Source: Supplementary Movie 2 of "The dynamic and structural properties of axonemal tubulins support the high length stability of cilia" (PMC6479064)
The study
The authors purify tubulin from the axonemes (the microtubule cores of cilia) of the green alga Chlamydomonas reinhardtii, polymerise it in a flow channel, and compare its behaviour with that of tubulin purified from bovine brain.

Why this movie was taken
It is the bovine brain tubulin comparison for the axonemal tubulin movies. There are no cells. In these assays, microtubules grow from short GMPCPP-stabilised bovine brain microtubule seeds held on the coverslip by antibodies, in buffer with free tubulin and GTP at 28 °C. Imaging is by interference reflection microscopy, which is label-free: microtubules appear dark on a grey background, and seed and newly added polymer are not separated by colour. The tubulin concentration for this movie is not stated. Single panel, 181 frames; the printed clock runs from 00:00 to 15:00 (min:s), about 5 s per frame. Scale bar 3 µm.

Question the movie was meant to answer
How do the length, ends and appearance of bovine brain microtubules change over time under these conditions?

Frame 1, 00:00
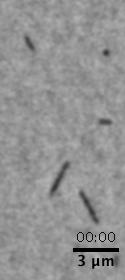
Short microtubules are poised here to act as templates for growth. Each microtubule is a hollow tube of αβ-tubulin dimers, and the seeds were assembled with GMPCPP, a GTP analogue that hydrolyses very slowly, so their lattice stays stable while antibodies hold them to the glass. From other work, free GTP-tubulin adds to both seed ends, faster at the plus end (exposed β-tubulin) than at the minus end. GTP is hydrolysed soon after incorporation, so a growing end keeps only a GTP-rich cap. Losing that cap triggers catastrophe, and the GDP lattice peels back rapidly, normally as far as the stable seed. With no cells, motors or added regulatory proteins, any such behaviour should come from brain tubulin itself, the reference for the axonemal protein.

At time zero the field holds four straight rods, two about 2.5 µm long and two about 1 µm, plus a compact spot that could be a very short seed, an upright one or a tubulin aggregate. These lengths suit bare or barely extended seeds, but the label-free contrast cannot show where a seed stops and new polymer starts. Polarity is also unknown; comparing growth at the two ends should suggest it. One frame cannot show whether elongation has begun.

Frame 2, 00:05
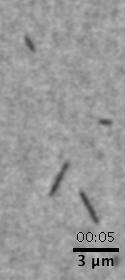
The four seed-bearing microtubules keep their lengths and positions over these 5 s, as expected for stable lattices held firmly by antibodies. This does not rule out growth. In other assays, brain microtubule plus ends typically add around 1 µm per minute or less at moderate tubulin concentrations, so one interval would bring at most about 0.1 µm, too little to separate from blur at the tips.

The compact spot has gone completely, leaving no stub, which makes my earlier suggestion that it might be a seed less likely. A GMPCPP lattice loses subunits far too slowly to dissolve in 5 s, and a GDP extension that collapsed should normally leave its seed behind. More likely, a loosely attached particle, perhaps a tubulin aggregate, came off the glass or drifted out of the thin layer near the surface where contrast is strong. Detachment of a very short, poorly anchored seed is also possible. Its loss is therefore not evidence of catastrophe.

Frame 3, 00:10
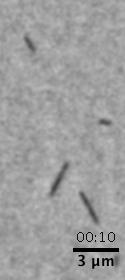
All four microtubules stay stable through this interval, with no end gaining or losing length beyond the frame-to-frame flicker at the tips. The two observations limit the system differently. Slow growth could still be hidden, since even 10 s at about 1 µm per minute would add less than 0.2 µm. Rapid collapse of a long extension would be hard to miss: in other assays, GDP lattice typically shortens at 10 µm per minute or more, removing most of a micrometre in 5 s. So either the ends are still bare GMPCPP seed, or any GTP-tubulin extensions are very short or still capped.

A delay before visible growth would not be surprising, because in other work a blunt seed end often has to build up a suitable tip structure before it elongates steadily. The compact spot has not returned, which fits a particle that left the surface but does not identify it.

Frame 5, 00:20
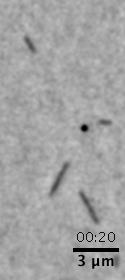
The four microtubules still show no net gain or loss: their ends stay in place to within the tip flicker, so the seeds remain stable and no catastrophe is visible. An end that had grown steadily at 1 µm per minute since time zero would have added about 0.3 µm, which should be starting to show. Elongation is therefore probably slower than that or still lagging.

A particle has bound the glass near the shorter seed on the right. It is absent at 00:10, fully formed at 00:15 and in the same place at 00:20, so it arrived within one interval and then stuck. Spontaneous nucleation is unlikely, because a new microtubule would lengthen gradually and, lying flat, should look no darker than its neighbours. This round spot is much darker, suggesting more material packed together, probably a tubulin aggregate or other debris. Whether it is related to the earlier spot cannot be told. The nearby seed shows no response.

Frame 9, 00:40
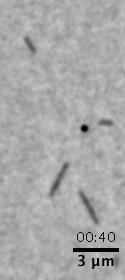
The short seed beside the particle has probably begun to elongate, the first sign that the free tubulin can support growth. It gains nearly 0.1 µm over the 20 s at its end facing away from the particle, small but steadily accumulating and about three times the tip flicker, while its other end stays put. That is slow addition, a few tenths of a micrometre per minute. The isolated short seed and the two long microtubules show no clear gain, so steady net growth at 1 µm per minute since time zero, which would have added almost 0.7 µm to an end, is ruled out everywhere.

The ends that are not visibly growing may still be lagging, since from other work a seed can need more free tubulin to start growing than an existing end needs to keep growing. Alternatively, free tubulin may be low enough that additions and losses nearly balance at many ends. The unstated concentration prevents a choice.

The dark particle stays fixed and round, with no filament emerging, which further favours an aggregate or debris over a nucleating microtubule.

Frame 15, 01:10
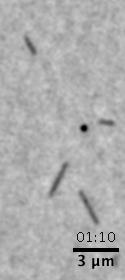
The two short seeds are elongating, each from one end, while the two long ones show no net change. The seed beside the particle has added a further 0.1 µm at its end facing away from the particle, continuing the slow gain that began before 00:40. The isolated short seed has gained about as much at the end nearer the other microtubules. Each gain builds up gradually to several times the tip flicker while the opposite end stays put, so it reflects subunit addition rather than sliding of a whole seed.

Growth is about 0.2–0.25 µm per minute, within the earlier limit. One-sided addition would make the advancing ends probable plus ends, though polarity is still unproven. The contrast between short and long seeds probably reflects different lag times at individual ends, since all share the same tubulin solution and seed length itself should not set the addition rate. No end shows rapid loss, so there is no sign of catastrophe.

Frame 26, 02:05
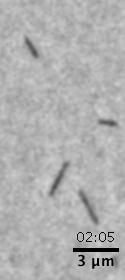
The two short seeds keep elongating at the same two ends: the isolated seed by about 0.25 µm at its end nearer the other microtubules, and the seed beside the particle by about 0.2 µm at its far end. Their opposite ends stay put, so this is polymer addition rather than sliding. At 0.2–0.3 µm per minute, a standard 13-protofilament lattice would gain roughly five to eight dimers per second net. The persistent asymmetry strengthens the case that these are plus ends, although an inactive minus end is inferred, not shown.

The two long microtubules show no gain beyond tip flicker at their ends, so these are probably still lagging or growing too slowly to detect.

The particle left the glass between 01:50 and 01:55 without leaving a filament, as expected for a loosely bound aggregate or debris. The neighbouring seed was already growing before it left, so its departure did not trigger growth.

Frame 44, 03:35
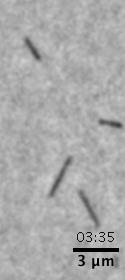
Growth has now spread to both long microtubules, which favours the idea that individual ends start after different lags. The central one has advanced by about 0.35 µm since roughly 02:10 at the end nearer the short seed on the right, progressively and with its opposite end fixed, so it is adding subunits rather than sliding. The other long one starts later, near 03:00, and gains about 0.2 µm at its end away from its neighbour. Both then grow at 0.2–0.3 µm per minute.

The two short seeds slow down: the isolated one averages only about 0.1 µm per minute over this interval, and the right-hand one falls to roughly 0.15 after 03:00. Sharing one tubulin solution, these ends probably differ through chance addition and loss and differences in tip structure.

Extension is almost entirely one-sided, consistent with faster plus ends. The right-hand long microtubule's other end has crept outward by about 0.1 µm since time zero, which may be slow minus-end growth. No extension collapses, so the growing ends presumably retain stabilising GTP caps.

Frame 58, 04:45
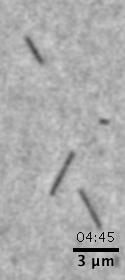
The first catastrophe has occurred: between 04:20 and 04:35 the short microtubule on the right loses about 0.9 µm from its growing end, while the opposite end stays put. Shortening is progressive, about 0.4 µm in each of the first two 5 s steps and 0.1 µm in the third. This is close to 5 µm per minute, about twenty times its growth rate, and fits protofilaments peeling from the tip better than the loss of one broken piece. Its tip had nearly stopped advancing since 03:35, just inside the edge of the field, so addition probably slowed and the GTP cap thinned until GDP lattice was exposed. From other work, slower-growing ends carry shorter caps and are less stable (PMC4829430).

The roughly 0.6 µm stub persists to 04:45, as expected for a GMPCPP seed, with no regrowth yet. It is shorter than the rod at time zero, so that rod likely already carried dynamic polymer.

The other three keep growing: the isolated seed and the central microtubule gain about 0.3 µm each, and the other long one nearly 0.2 µm. Unsynchronised loss in shared tubulin points to chance events at individual ends.

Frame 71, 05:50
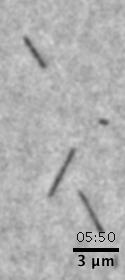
The three uncollapsed microtubules keep adding subunits at their main growing ends, while the stub on the right shows no regrowth more than a minute after its catastrophe. The isolated microtubule gains about 0.3 µm and the central one about 0.25 µm, both near 0.3 µm per minute. The other long one also gains about 0.3–0.4 µm at the same end as before; its tip now meets the clock lettering, so its exact gain is uncertain.

That same long microtubule briefly shortens at its opposite end. Between 04:45 and 05:10 this end retreats by about 0.17 µm, back to near its time-zero position, while the main tip does not move with it, so whole-rod sliding is unlikely. It had crept outward before, so slow minus-end growth followed by a small loss of that polymer down to the seed is the likely reading.

The stub keeps its length, as expected for GMPCPP lattice. Its silence despite continued growth elsewhere fits a fresh lag at a seed end rather than exhausted tubulin: extending an existing tip is probably easier than rebuilding one. No main growing end collapses, so those ends presumably remain capped.

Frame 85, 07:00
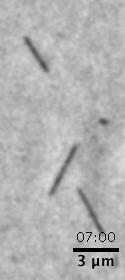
The isolated microtubule stays in steady growth, the central one has nearly stopped advancing, and the stub has been silent for almost two and a half minutes since its catastrophe. The isolated microtubule gains about 0.3 µm at its established end, near 0.27 µm per minute, so dimer addition still outpaces loss and its cap presumably persists. The central one gains about 0.2 µm by 06:25, then almost nothing up to 07:00. Addition and loss are now nearly balanced at this tip, so its GTP cap may be thinning, although the cap itself is not seen. The stub's inactivity strengthens the case for a difficult restart at a blunt seed end, though a damaged or blocked end is possible.

The other long microtubule's opposite end extends again by about 0.17 µm along its axis, gradually, at roughly 0.15 µm per minute. The other microtubules' fixed ends do not share this movement, so renewed slow minus-end addition is more likely than drift. The lettering covers its main tip, which leaves a small amount of sliding possible. The central microtubule's opposite end moves by only about 0.1 µm, near the limit of detection.

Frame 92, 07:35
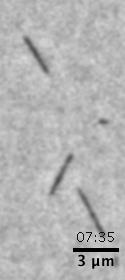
The central long microtubule has switched to shortening, the second catastrophe in this movie. Its growing end, almost stalled since about 06:30, holds position until 07:20, then retreats progressively, losing about 0.7 µm by 07:35 while its opposite end stays essentially fixed. Stepwise loss from the tip fits protofilaments peeling off GDP lattice after the GTP cap is lost, rather than breakage. As in the first collapse, the tip stops gaining length before it shortens, which fits a cap that dwindles as addition slows.

Shortening averages about 3 µm per minute, over ten times the growth rate but slower than the roughly 15 µm per minute averaged by bovine brain microtubules in another label-free assay (PMC6687165). The remaining 2.9 µm still exceeds the time-zero length of about 2.5 µm, so some dynamic polymer probably remains above the seed.

The isolated microtubule gains roughly 0.1 µm in the same solution, mostly by 07:15, so the switch is again local to one end. The stub remains silent; the other long microtubule shows no clear change, with its growing tip partly hidden by the lettering.

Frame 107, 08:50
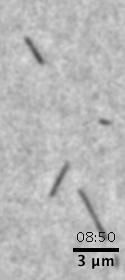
Two microtubules have now finished shortening, probably stopped in different ways. The central one loses another 0.6 µm by 07:50, then holds near 2.4 µm. That is close to its time-zero length, so depolymerisation probably ran to the slowly hydrolysing GMPCPP seed, which has yet to regrow.

The isolated microtubule then undergoes the third catastrophe. Its tip stands still from about 07:15 to 08:00, then loses about 0.5 µm by 08:10 and 0.35 µm more by 08:15, always from its established growing end. At roughly 4 µm per minute, this again fits loss of the GTP cap after a stall. The remaining 1.9 µm is well above its roughly 1.1 µm at time zero, so it probably stopped within dynamic polymer. After about 25 s without change it gains roughly 0.1 µm by 08:50, which points to a rescue without added proteins.

The stub gains about 0.1 µm after 08:40, so its lag of about four minutes is ending. The other long microtubule's main tip shows no collapse, but its opposite end again retreats abruptly, by about 0.2 µm around 08:05, to near its time-zero position, before creeping out once more. This probably is a small minus-end catastrophe.

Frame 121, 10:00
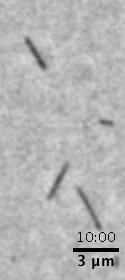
The last intact long microtubule has undergone catastrophe, the fourth in this movie. Its growing tip, overlapping the clock lettering, seems to gain nothing from about 09:15 to 09:50, then loses about 0.5 µm by 09:55 and nearly 0.4 µm more by 10:00, roughly 5 µm per minute. At about 3.1 µm it remains longer than at time zero, so dynamic polymer probably remains. Its opposite end has moved outward by about 0.15 µm, which the other microtubules' fixed ends do not share, so slow growth there is likely.

The isolated microtubule gains about 0.35 µm at the end that had shortened, confirming rescue: this tip has regained net growth, near 0.3 µm per minute, presumably by rebuilding a GTP cap. The stub adds a further 0.2 µm, confirming its restart.

The central microtubule gains 0.2–0.25 µm at the end away from the stub, opposite the one that collapsed, while that collapsed end stays fixed. This makes minus-end growth plausible, although its rate, about 0.25 µm per minute, is near that of the presumed plus ends and leaves polarity uncertain.

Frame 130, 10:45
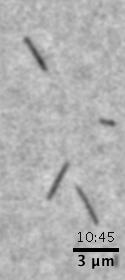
The fourth catastrophe has ended, probably because depolymerisation reached the GMPCPP seed. The long microtubule loses another 0.4 µm or so from its collapsing tip by 10:10, then that end stays put through 10:45. About 2.75 µm remains, near its 2.5 µm at time zero plus the small extension added at the opposite end. The "remaining dynamic polymer" I inferred at 10:00 was therefore mostly lost within the next 10 s. Rescue near the seed would look similar, but no renewed growth is evident; 35 s at about 0.2 µm per minute would add only about 0.1 µm, near tip blur.

Elsewhere, the isolated microtubule gains a further 0.1–0.15 µm at its rescued end, and the stub gains about as much at its end farther from the other microtubules, confirming its restart. Both grow near 0.2 µm per minute, similar to rates before catastrophe, so their tips again add more tubulin than they lose. The central microtubule shows no net change, so the opposite-end growth reported at 10:00 has slowed or paused.

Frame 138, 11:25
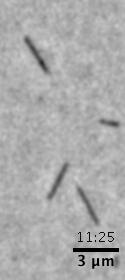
The two growing microtubules keep adding tubulin, while both long ones remain in a lag after collapsing. The stub gains about 0.25 µm at its already active end, and the isolated microtubule 0.15–0.2 µm, building up over the 40 s while their opposite ends stay put. The stub has sped up: since about 10:30 it has grown near 0.35 µm per minute, roughly twice its rate just after restart, while the isolated one stays near 0.2. Because both share one tubulin solution, the change probably lies in the stub's own tip, such as a more complete end structure, rather than in tubulin supply. Their GTP caps presumably remain intact. The stub, now about 1.3 µm, has roughly doubled since its collapse, so its seed end was neither permanently blocked nor damaged.

The long microtubules show no net change at either end. The central one's collapsed end has been silent for about three and a half minutes, comparable to the stub's lag of roughly four minutes, so continued inactivity does not require a defective end.

A dark, round particle near the isolated microtubule is present at 11:15 and 11:20 and has almost gone by 11:25, more like transient debris than nucleation.

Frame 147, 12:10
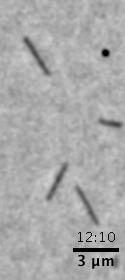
The isolated microtubule stays in its growth phase, while the stub's fast growth has ended. The stub gains about 0.2 µm at its end farther from the other microtubules, nearly all by 11:55, then its tip almost stops at a length of about 1.5 µm. That is the length and place at which it stalled before its first collapse, so addition there may again be falling to the level of loss, with its cap presumably shrinking. Two stalls at one site could be chance or a local obstacle; this tip lies just inside the edge of the field. The isolated microtubule gains about 0.2 µm, near 0.25 µm per minute, so its tip still adds more tubulin than it loses.

The central microtubule's collapsed end is still silent after more than four minutes, now about as long as the stub's lag. The other long microtubule shows no clear change at either end.

A very dark, round particle binds the glass between 11:30 and 11:40 and stays fixed with no filament, more consistent with an aggregate or debris than nucleation. It sits exactly where the compact spot was at time zero, so this may be a sticky patch or a tethered particle that returns to the surface.

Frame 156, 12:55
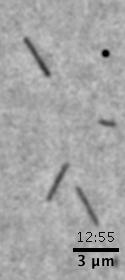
The short microtubule on the right has undergone a second catastrophe, the fifth in this movie, so one regrown seed has now gone through repeated growth and collapse. Its growing end makes almost no advance from 12:10 to 12:50, then loses about 0.4 µm by 12:55 while the opposite end stays put, roughly 5 µm per minute. As in its first collapse, the tip stalls for close to a minute before shortening, and at the same place, which fits a GTP cap thinning until GDP lattice is exposed, though the cap itself is not seen. About 1.1 µm remains against the 0.6 µm stub left before, so dynamic polymer is probably still present and depolymerisation may be continuing.

The isolated microtubule also pauses: it shows no net gain over 40 s in which its earlier rate would have added about 0.15 µm, several times the tip flicker. It has not collapsed, so a stall raises the chance of catastrophe at most and does not ensure it.

Neither long microtubule changes clearly. The central one's collapsed end has now been silent for about five minutes, longer than the stub's lag, so a variable restart delay or an impaired end both remain possible.

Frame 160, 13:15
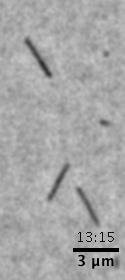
The second catastrophe of the short microtubule on the right has run down to its seed, confirming that the 12:55 collapse was still under way. Its shrinking end loses about 0.4 µm more by 13:00 (near 5 µm per minute) and 0.1 µm by 13:05, then holds through 13:15 while the opposite end stays put. About 0.65 µm remains, matching the 0.6 µm left by the first collapse. Stopping twice at the same length strongly suggests that the GMPCPP seed blocks further peeling, whereas a chance rescue could stop anywhere. The polymer added between collapses was therefore GDP lattice and fully lost.

The isolated microtubule keeps its length, but 20 s of growth would add less than 0.1 µm, so it may be pausing or growing slowly. Neither long microtubule changes beyond a slight shift shared by the whole field.

The dark particle largely disappears between 13:10 and 13:15, leaving a faint spot and no filament, further favouring a loosely bound aggregate or debris over nucleation.

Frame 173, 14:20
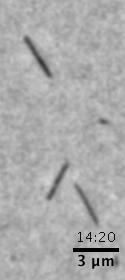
The right-hand long microtubule is now growing at the end opposite the one that collapsed. This end extends by roughly 0.15 µm relative to its neighbours, mostly between 13:45 and 14:10, while the collapsed tip, now in clear view, does not move with it. Dimer addition therefore explains the gain better than sliding. If the collapsed end is the plus end, this is minus-end growth. Its rate of about 0.2 µm per minute is near that of the presumed plus ends here and near the 0.25 µm per minute measured for brain minus ends in another label-free assay (PMC6687165), so polarity stays open.

The isolated microtubule gains about 0.1 µm at its rescued end by 13:50, then pauses without collapse. The stub keeps its length about 75 s after its second collapse, consistent with a seed in another restart lag. The central microtubule's collapsed end has been silent for six and a half minutes, although growth elsewhere shows that assembly-competent tubulin is still available.

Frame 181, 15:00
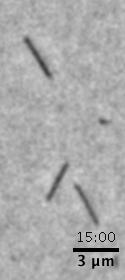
The brain microtubules end the movie without a further catastrophe: over these last 40 s, all four keep their lengths to within tip flicker. Growth at 0.2 µm per minute would add only about 0.13 µm, so slow addition could be partly hidden, but collapse at 3–5 µm per minute could not. The right-hand long microtubule shows no further advance at its recently growing end, so that growth has paused or is too slow to detect. The isolated one holds its regrown length of about 3.1 µm but has gained nothing for more than a minute, so its tip is pausing, presumably still stabilised by a cap. The stub has not restarted about two minutes after its second collapse, and the central microtubule's collapsed end has stayed silent for about seven minutes.

Across 15 minutes, each microtubule has grown slowly and collapsed at least once, and the stub twice. This unsynchronised dynamic instability needs only tubulin, GTP and seeds. Four microtubules are too few for reliable catastrophe rates, and polarity remains unproven.

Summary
Brain tubulin shows dynamic instability here: ends slowly add GTP-tubulin, then abruptly lose GDP lattice, presumably when a stabilising GTP cap is lost. GMPCPP seeds probably set the floor for this loss. Visible growth started at different times: on the two short microtubules by about 00:40–01:10, on the central one near 02:10 and on the right-hand long one near 03:00. Typical growth was 0.1–0.35 µm per minute, mainly at one end. Five catastrophes of these main growing ends followed: the short right-hand microtubule (04:20–04:35), the central one (07:20–07:50), the isolated one (08:00–08:15), the right-hand long one (09:50–10:10) and the short right-hand one again (12:50–13:05). Shortening was roughly 3–5 µm per minute, caught progressively at the tip. The short one twice stopped near 0.6 µm, and both long ones returned to about their time-zero tip positions. The isolated one was instead rescued near 1.9 µm and regrew to about 3.1 µm. The short one restarted near 08:40, but the central one's collapsed end stayed silent.

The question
The movie answers this partly. Qualitatively it is clear: bovine brain microtubules lengthen slowly, shorten more than ten times faster and can regrow, without synchrony between neighbours. The isolated one goes from about 1.1 µm (00:00) to 2.7 µm (07:00) and 3.1 µm (15:00). The central one goes from 2.5 to 3.7 µm (07:00), then about 2.7 µm (11:25). The short one goes from 0.8 to about 1.55 µm, shrinks to 0.6 µm, regrows to about 1.55 µm and shrinks again. All stay essentially straight and single, and the contrast does not resolve tip structure. Four microtubules, unmarked polarity, unstated tubulin concentration and one tip overlapped by lettering prevent reliable rates, and comparison with axonemal tubulin needs its own movies.

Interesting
1. The opposite ends of both long microtubules also grew, but in short episodes. The right-hand one crept out at about 0.15 µm per minute and twice fell back abruptly by nearly 0.2 µm (about 04:45–05:10 and 08:00–08:10) to near its time-zero position, finishing about 0.5 µm out. The central one gained about 0.25 µm, mostly between 09:00 and 10:00. Minus-end growth with small catastrophes is likely, since the other microtubules' fixed ends did not move, but polarity is unmarked. Polarity-marked seeds or gliding on a motor of known direction would test it.

2. The growing tips paused before they collapsed: in the four catastrophes with the tip in clear view, net growth fell to almost nothing for about 45–55 s beforehand. Thinning of the GTP cap as addition slows would explain this. The isolated microtubule also paused twice without collapsing (12:10–12:50 and after 13:50), so a pause does not commit a tip to catastrophe. The pauses are measured; the cap is inferred. Imaging a cap marker alongside length would test it.

3. Collapsed ends had different fates. The short seed restarted after about four minutes, the central one not within seven, and the isolated one was rescued without added proteins. Rebuilding a tip on a seed may be a rare event, and retained GTP-tubulin, a lattice defect or a surface contact could have stopped peeling in the rescue. The events are clear, their causes are guesses. Labelled seeds, many more ends and several tubulin concentrations would help.

